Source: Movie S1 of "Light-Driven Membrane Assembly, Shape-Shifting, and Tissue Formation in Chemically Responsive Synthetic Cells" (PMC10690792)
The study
The authors make artificial lipids with two azobenzene-containing tails and test how light and added chemicals affect the structures these lipids form in water. No living cells are filmed. Azobenzene switches from its trans to its cis form under 365 nm light, and back under 470 nm light or slowly on its own.

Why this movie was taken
It follows lipid 1 (AB-C12), made in situ overnight by imine formation between an azobenzene aldehyde and dodecylamine in HEPES-buffered saline, pH 7.5. The paper calls the starting material aggregates. Single panel, greyscale transmitted-light view that looks like phase contrast (the mode is not stated for this movie); no fluorescent marker. A purple dot with "365 nm LED" is a label marking illumination, and a clock below it appears to read minutes:seconds:milliseconds; neither is shown in the first frame. The stated exposure is 3 min. Scale bar 10 µm.

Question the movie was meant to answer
Does 365 nm light affect the form of the lipid material, and if so, how and when?

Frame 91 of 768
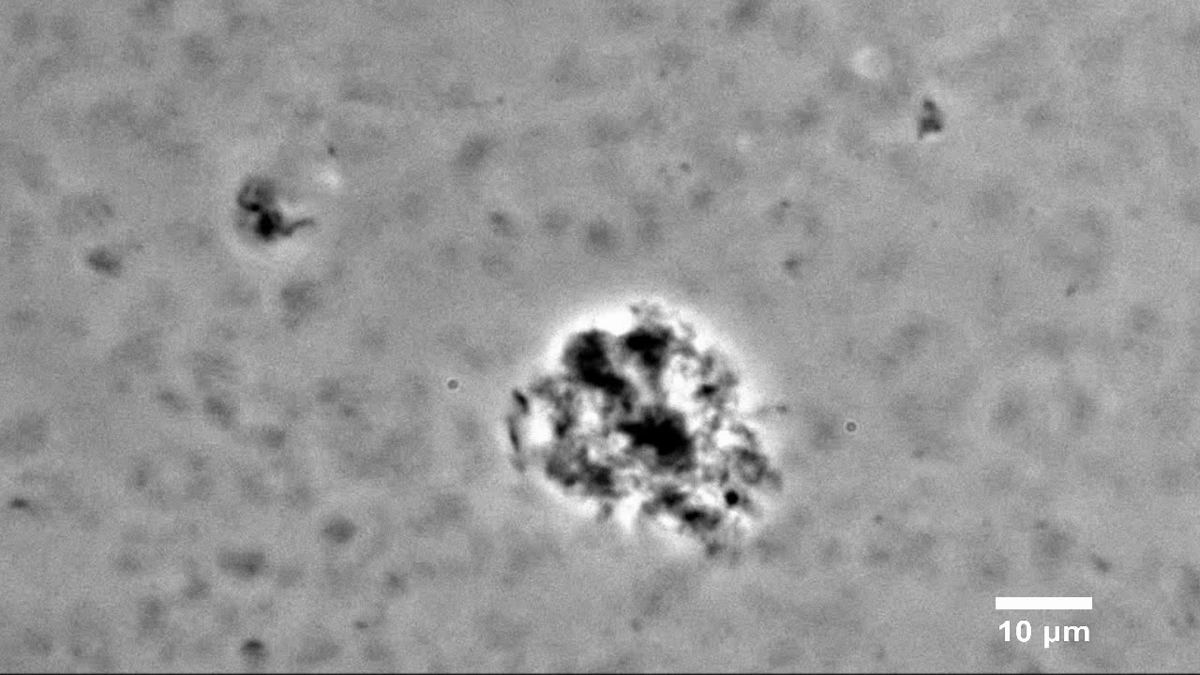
The material here is a cell-free lipid, AB-C12, that formed overnight as an azobenzene aldehyde condensed with dodecylamine into an imine. That bond is reversible in water, and burying the greasy product in an assembly probably helps to sustain it. Each lipid carries two tails containing azobenzene. In the trans form azobenzene is long and nearly flat, so neighbouring tails can stack tightly; the cis form made by 365 nm light is bent and more polar, and generally packs poorly. The experiment asks whether switching the tails is enough to reorganise the whole assembly, for example by loosening it, dispersing it or letting it become fluid membrane.

With no LED label yet, the lipid is presumably still mostly trans. It sits in a compact, lumpy aggregate nearly 30 µm across, with dense clumps, paler gaps and a ragged edge. A fluid bilayer or droplet would tend to round up under tension or bending energy, so this outline suggests stiff, poorly fluid packing, although a still frame cannot prove it. One small, dark, round body near the margin could be a droplet or compact particle. Smaller irregular clumps lie nearby, and blurred ones lie out of focus, so aggregation is widespread. I see no clear large vesicle.

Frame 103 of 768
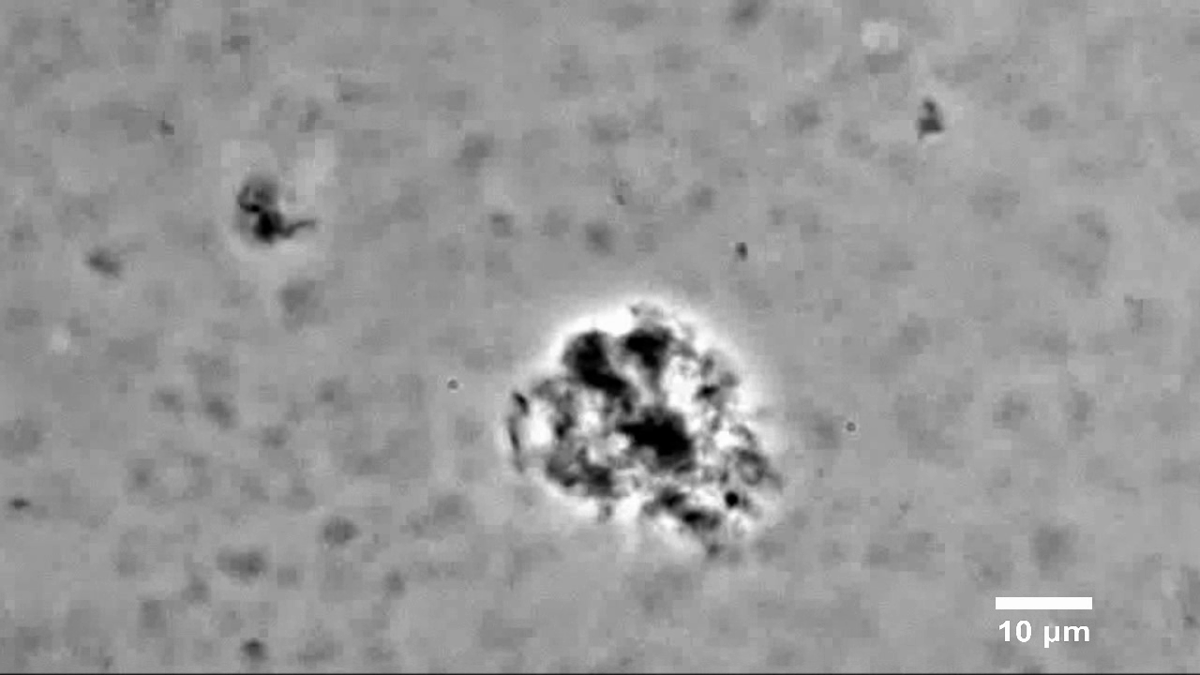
The lipid assembly is at rest: with no LED label yet, the large aggregate keeps the same clumps, gaps and ragged margin, and its small round body stays in place. The smaller clump with a thin tail also holds its shape, and the tail does not visibly flex. Tiny particles nearby do change position or drift in and out of focus from frame to frame, as expected for Brownian motion, so the surrounding buffer is fluid and the stillness belongs to the aggregates. They have probably settled on or stuck to the glass, with mostly trans tails packed too firmly to rearrange on this timescale; adhesion alone could explain the lack of drift, but less easily the unchanged internal detail.

This serves as a short dark baseline: without 365 nm light, the material shows no spontaneous rounding, swelling or dispersal. The slight smoothing of the background is video compression, not lipid dissolving.

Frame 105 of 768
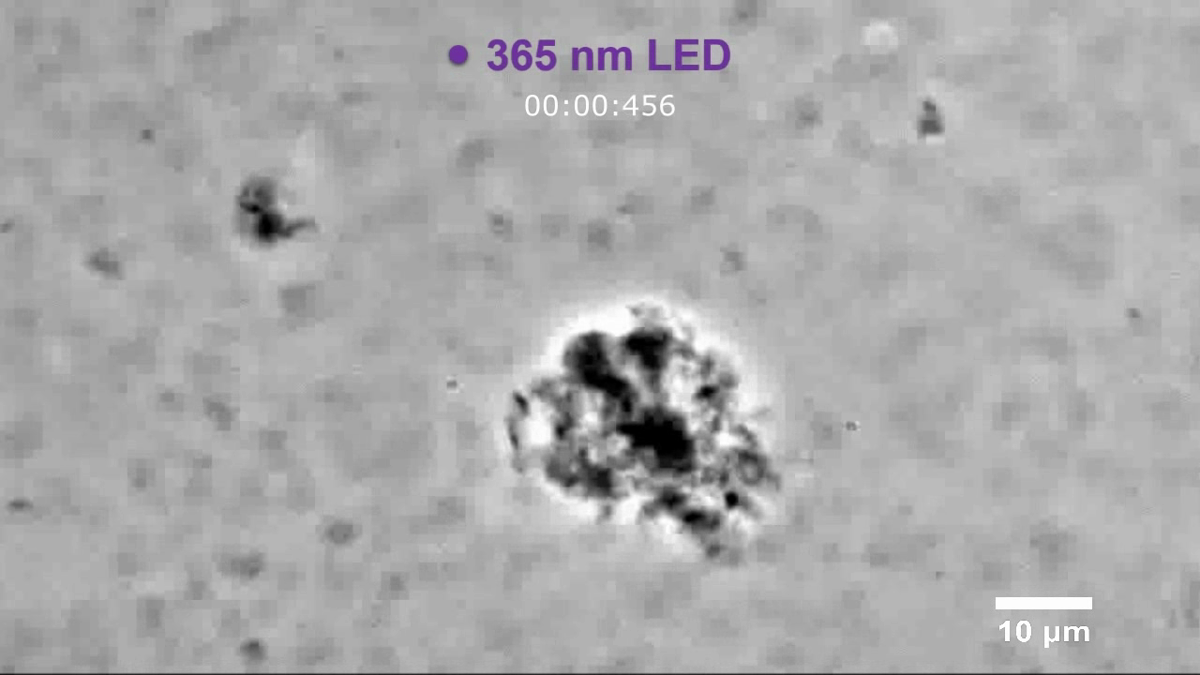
The 365 nm exposure has just begun, with the clock near 0.46 s, and the lipid assembly has not visibly responded. Its dense clumps, pale gaps, ragged edge and round body all remain in place, and the smaller tailed clump is also unchanged. A faint ring-like profile at the aggregate's margin, a few micrometres across, was already there before the light, so it cannot be counted as a light-made vesicle. Only small suspended particles shift or go out of focus, as they did in the dark.

A single azobenzene isomerises within picoseconds of absorbing a photon, so some tails are probably already cis. Converting the population takes longer: it depends on light dose, and the dense material absorbs strongly and shades its interior, while tight packing can hinder the bending. The assembly probably tolerates a small cis fraction until enough tails have switched to loosen the packing. The movie does not measure the cis fraction directly.

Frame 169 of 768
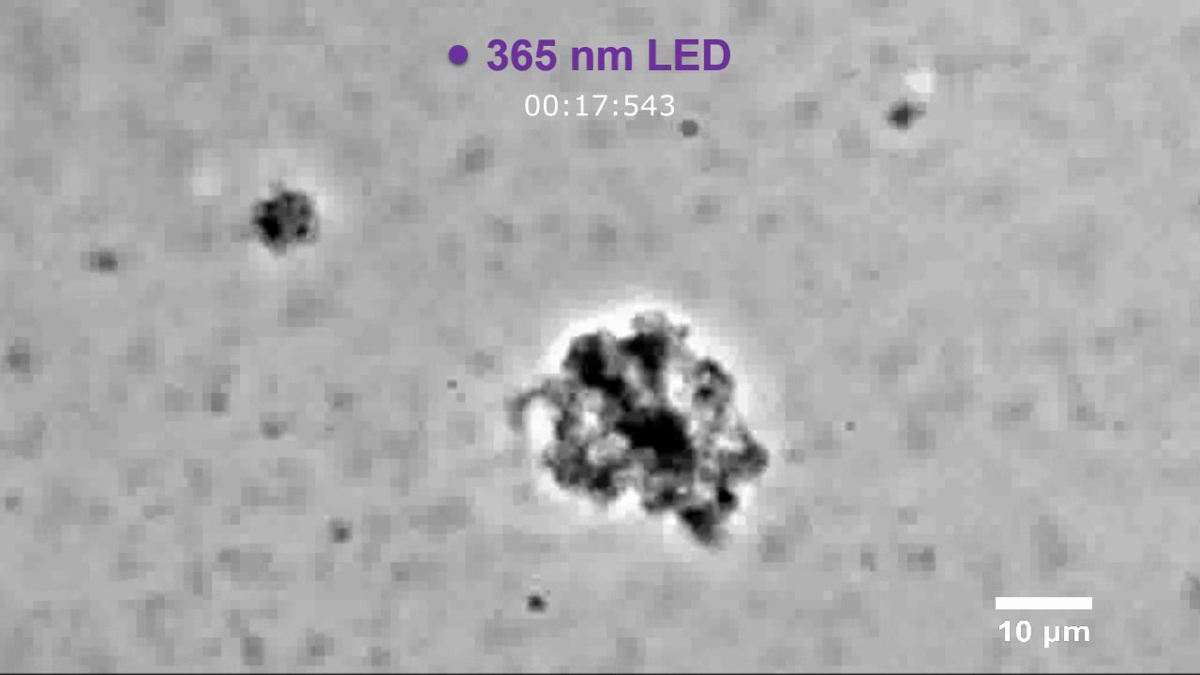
After a lag of roughly 10-12 s in 365 nm light, the lipid begins to reorganise, probably because enough tails are now cis to break up the stacking and let molecules slide past each other. The finest projections at the large aggregate's edge are the first to stir, thickening and shortening from about 10-11 s. The small tailed clump holds its shape until 12.2 s, then draws in its tail by 13.3 s. By 14.3 s it is a roundish, granular body about 8-9 µm across, and by 17.5 s it has tightened to about 7 µm. Softened material pulled in by interfacial tension would behave this way, reducing its contact with water. Rotation or release from the glass could explain part of the clump's change.

The bulk of the large aggregate follows more slowly: its ragged edge draws in and the ring-like profile at its margin collapses into a compact tip by about 14 s, but the dense core and pale gaps persist. Its greater mass and self-shading probably delay it. The small round body near the margin stays distinct and is carried inward as the lipid around it gathers, so it does not merge as freely as its neighbours. The similar timing of the two bodies favours a material response over chance tumbling. So far the assemblies contract rather than disperse, and I see no clear vesicle.

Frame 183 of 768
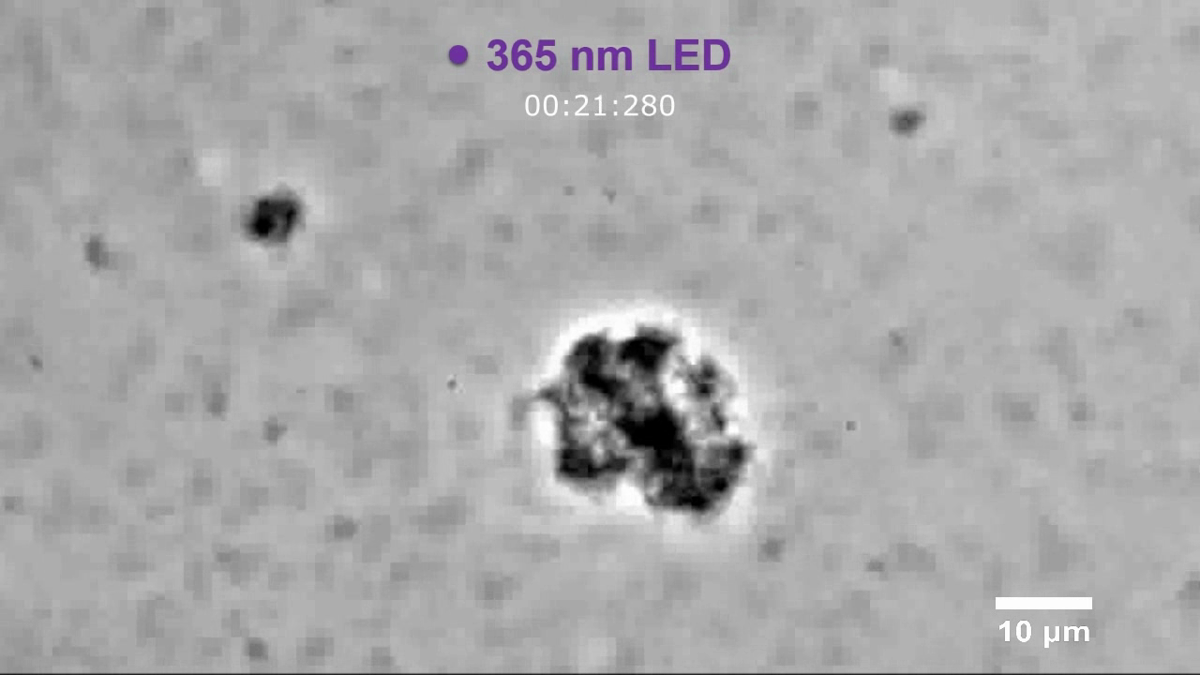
The large aggregate has now clearly joined the contraction, pulling its outlying lobes in toward a core that stays put. The pointed lower lobe shortens slowly at first, then by about 20.7 s has merged with its neighbours into one blunt mass, and the aggregate's height falls from roughly 24 to 20 µm. Such coalescence suggests that the cis-rich lipid is softening enough for interfacial tension to fuse clumps that were only touching before. Because the merged lobe looks darker and more continuous, the material is probably gathering and thickening, although some loss into the buffer cannot be excluded.

The response remains uneven: the large pale gap and a thin marginal strand persist, perhaps held by adhesion to the glass or by stiffer, still trans-rich lipid. The smaller clump shrinks slightly to about 6 µm, and its grains merge into a few dark lumps, so it still leads. Inward movement centred on a fixed core argues against simple rotation of the large aggregate. Neither has become a smooth droplet or a clear vesicle.

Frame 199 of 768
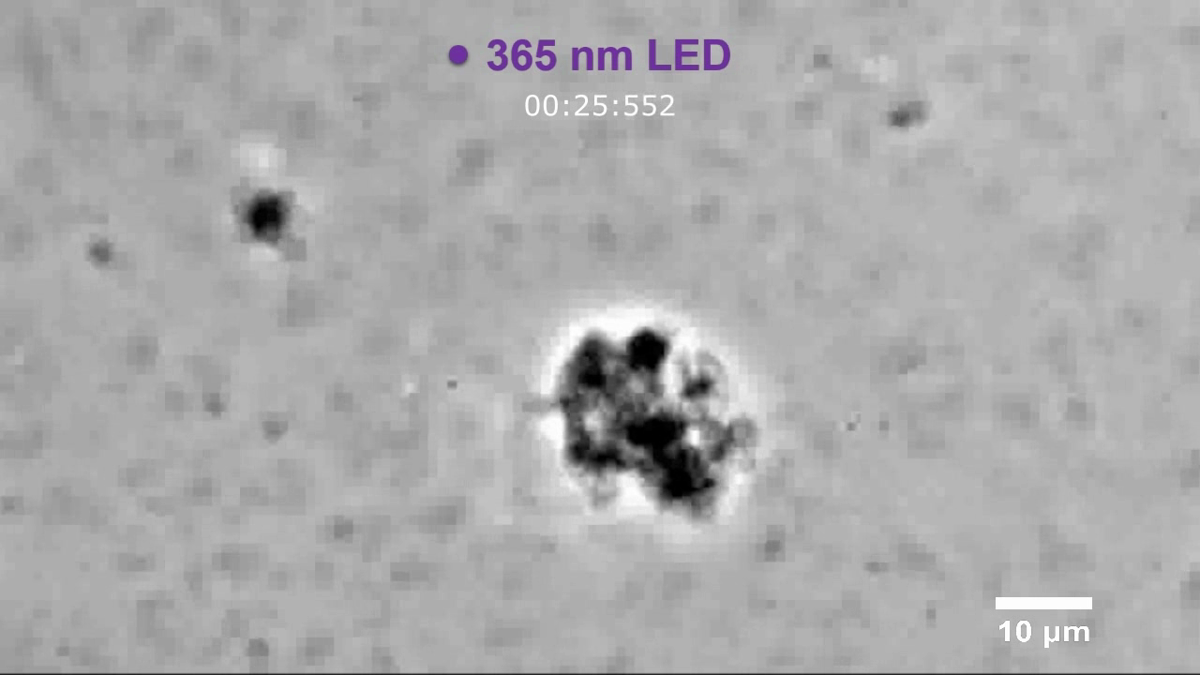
The lipid is changing from simple contraction to a mixed state, in which dense material condenses further while its margin opens into pale, rounded bodies that may be the first vesicles. A faint bulge swells from the lower edge by about 23 s. The outer part of the merged lobe then pales and breaks up, and by 25.6 s it has become a ring-like profile nearly 3 µm across. Beside the large gap, the marginal strand gives way to a thin, smooth arc around a small dark clump. The smaller clump follows suit, with a dark, rounder core and a pale fringe.

Bent, more polar cis tails probably let water in between loosened lipid layers, so they swell, bend and perhaps close as fluid membrane. The edge would lead because it receives the most light and touches buffer. Pale droplets or phase-contrast edge effects could look similar, so membrane is not yet proven. Meanwhile the upper lobe tightens into a dark, rounded body, supporting softening. My suggestion that stiff lipid held the strand now looks unlikely, since it is among the first parts to transform.

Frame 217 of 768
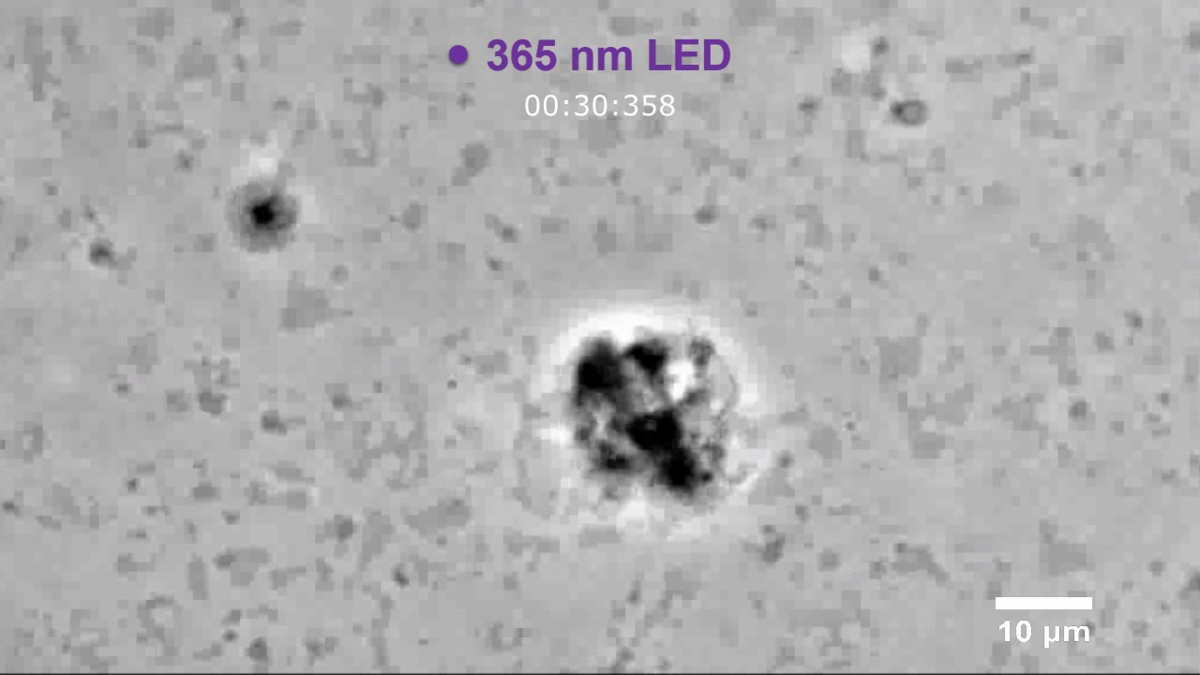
The lipid is now unfolding from its dense core into thin, curved films, which makes membrane formation more likely than simple droplet formation. By about 27-28 s, the pale bodies on the margin beside the large gap have widened into overlapping, thin-walled arcs, as expected if loosened layers take up water and separate. The core appears to feed this growth, since its dark lower strip thins and breaks up while the larger dark masses remain. A faint curved outline about 5 µm beyond the opposite edge comes up together with compression blotches over the whole field, so I do not count it as membrane.

The smaller clump makes the same change more symmetrically: its dark core shrinks inside a round grey shell about 7 µm across. Swollen multilayered lipid around an unconverted centre would look like this, although a focus shift could contribute. The margins therefore open while the large assembly as a whole remains compact, about 20 µm across and still slightly shrinking. Condensing of the interior and swelling of the edge are running side by side, with the dark lipid area falling from about 97 to 78 µm² as the films spread. The blotchy background is not good evidence of released lipid.

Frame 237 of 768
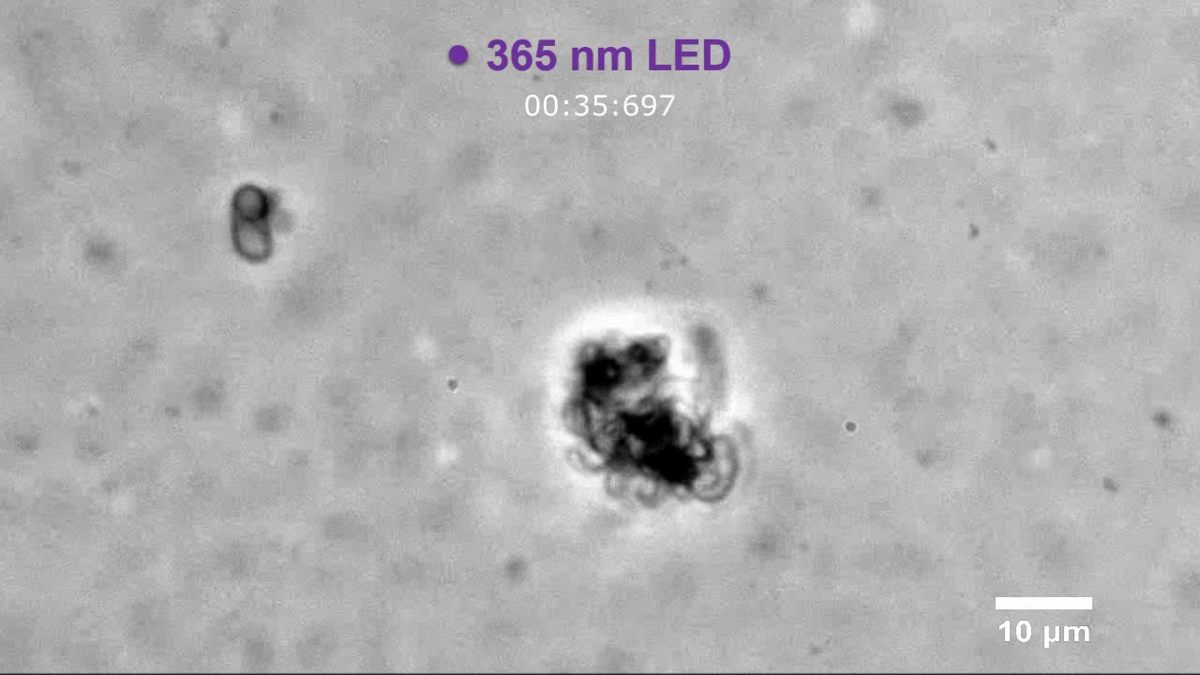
The lipid is now forming recognisable membranes, with nested, smoothly curved walls enclosing paler interiors. The smaller clump goes furthest: its dark core and grey shell give way at about 32 s to touching rounded compartments, and by 35.7 s to a body roughly 8 µm long, with a distinct wall around a pale lumen and a round compartment at one end. A solid droplet would not show this internal partitioning, so vesicles, probably with several bilayers, are the better reading.

On the large aggregate, loops 2-3 µm across bud along the lower margin, while larger concentric arcs spread from one corner and persist. Hydrated, cis-rich layers are probably peeling from the dense reservoir, which stays dark inside. The film beside the gap blurs and separates, probably lifting out of focus. The assembly as a whole is still compact, about 18-20 µm across, so membrane is forming without net expansion yet.

The clearing image may make the loops seem to appear more abruptly than they did.

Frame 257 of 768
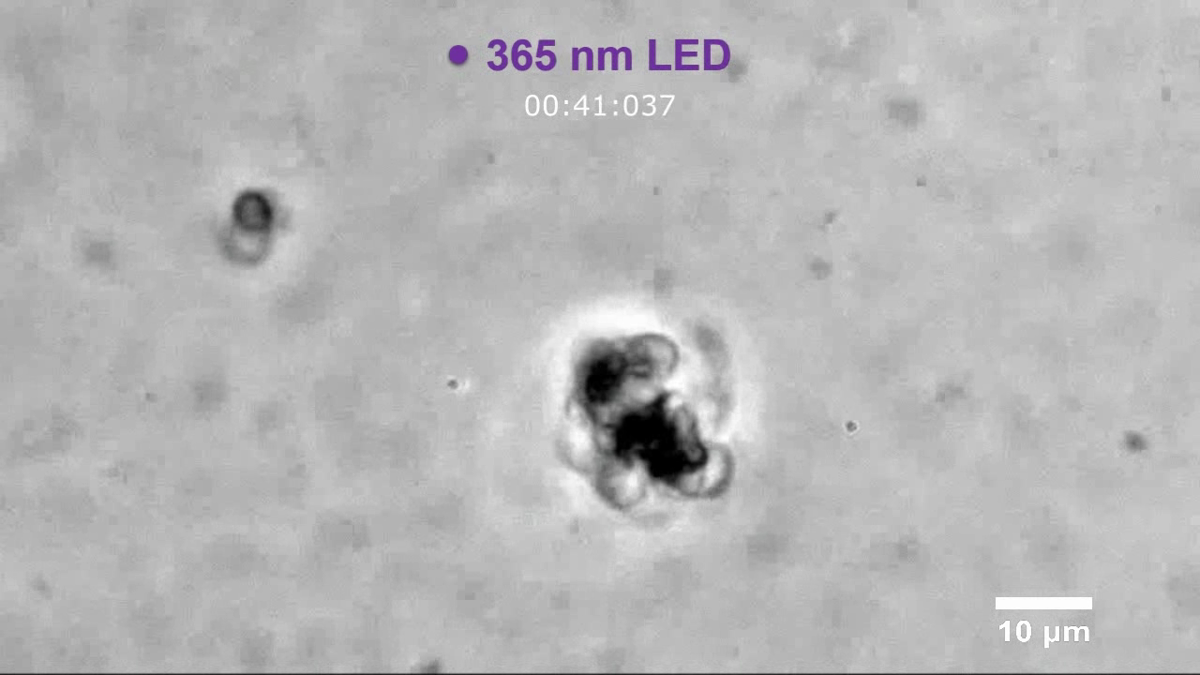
The lipid is coarsening into fewer, larger compartments as more of its dense store becomes membrane. Along the large aggregate's lower margin, the crowd of 2-3 µm loops gives way by about 40 s to broader, smooth lobes, one about 5 µm across. Fusion or continued swelling would both do this: cis-rich membrane is probably fluid enough to merge and relax toward lower bending energy. I cannot see a wall rupture between two loops, and some may have left focus.

The upper lobe, which had only condensed before, now converts too. Its dark end rounds by about 37 s, then pales and expands into a thin-walled bulge 4-5 µm wide, as expected if water enters while lipid spreads into its wall. The dark central mass persists, probably as unconverted or multilayered lipid.

The smaller body stays divided: one compartment remains dark and round, while its partner pales and bulges sideways from its former straight alignment. That suggests a deformable membrane, though tilting or a focus change could contribute.

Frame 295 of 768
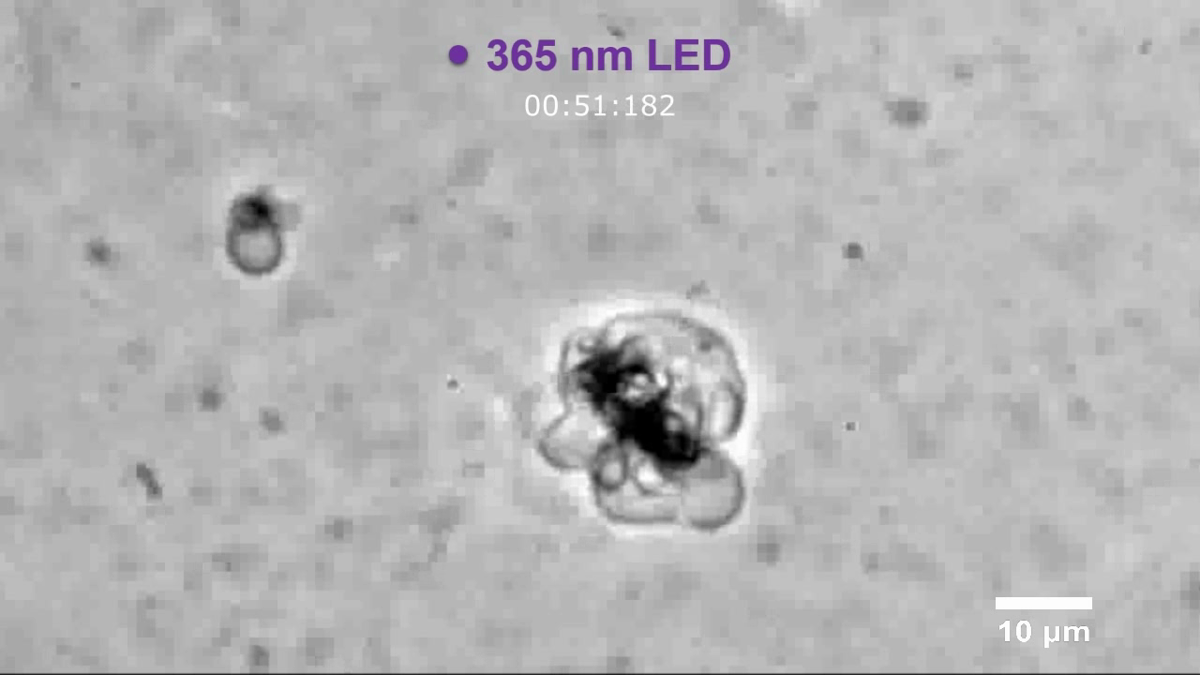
The lipid now forms large, thin-walled vesicles that stay attached to the dense core, and net swelling begins to reverse the early contraction. The film beside the gap, which I had lost to blur, returns by about 44 s and becomes the wall of a dome arching over the gap by 51 s, with smaller compartments inside. The side lobe and the lower corner lobe widen to about 5-6 µm. From a minimum near 19-20 µm at 41 s the assembly widens to roughly 22-23 µm, still less than the aggregate it came from. The smooth walls suggest fluid, cis-rich bilayers that take up buffer; lipid probably reaches them from the core, which becomes a narrower dark band.

In the smaller body, the pale compartment grows into a clear vesicle about 5-6 µm wide beneath an irregular dark cap, probably its remaining reservoir.

The sharpest change, at 43-46 s, coincides with a focus shift, so some walls probably existed earlier. Growth between 47 and 51 s, in steadier focus, is more secure. The upper bulge does not open at the dome's rim: the dome's outer wall appears beyond it at about 47-48 s, and the bulge remains visible beneath that wall before its outline fades by about 50 s. It therefore probably lies inside or behind the dome; fusion is possible, but I see no wall opening.

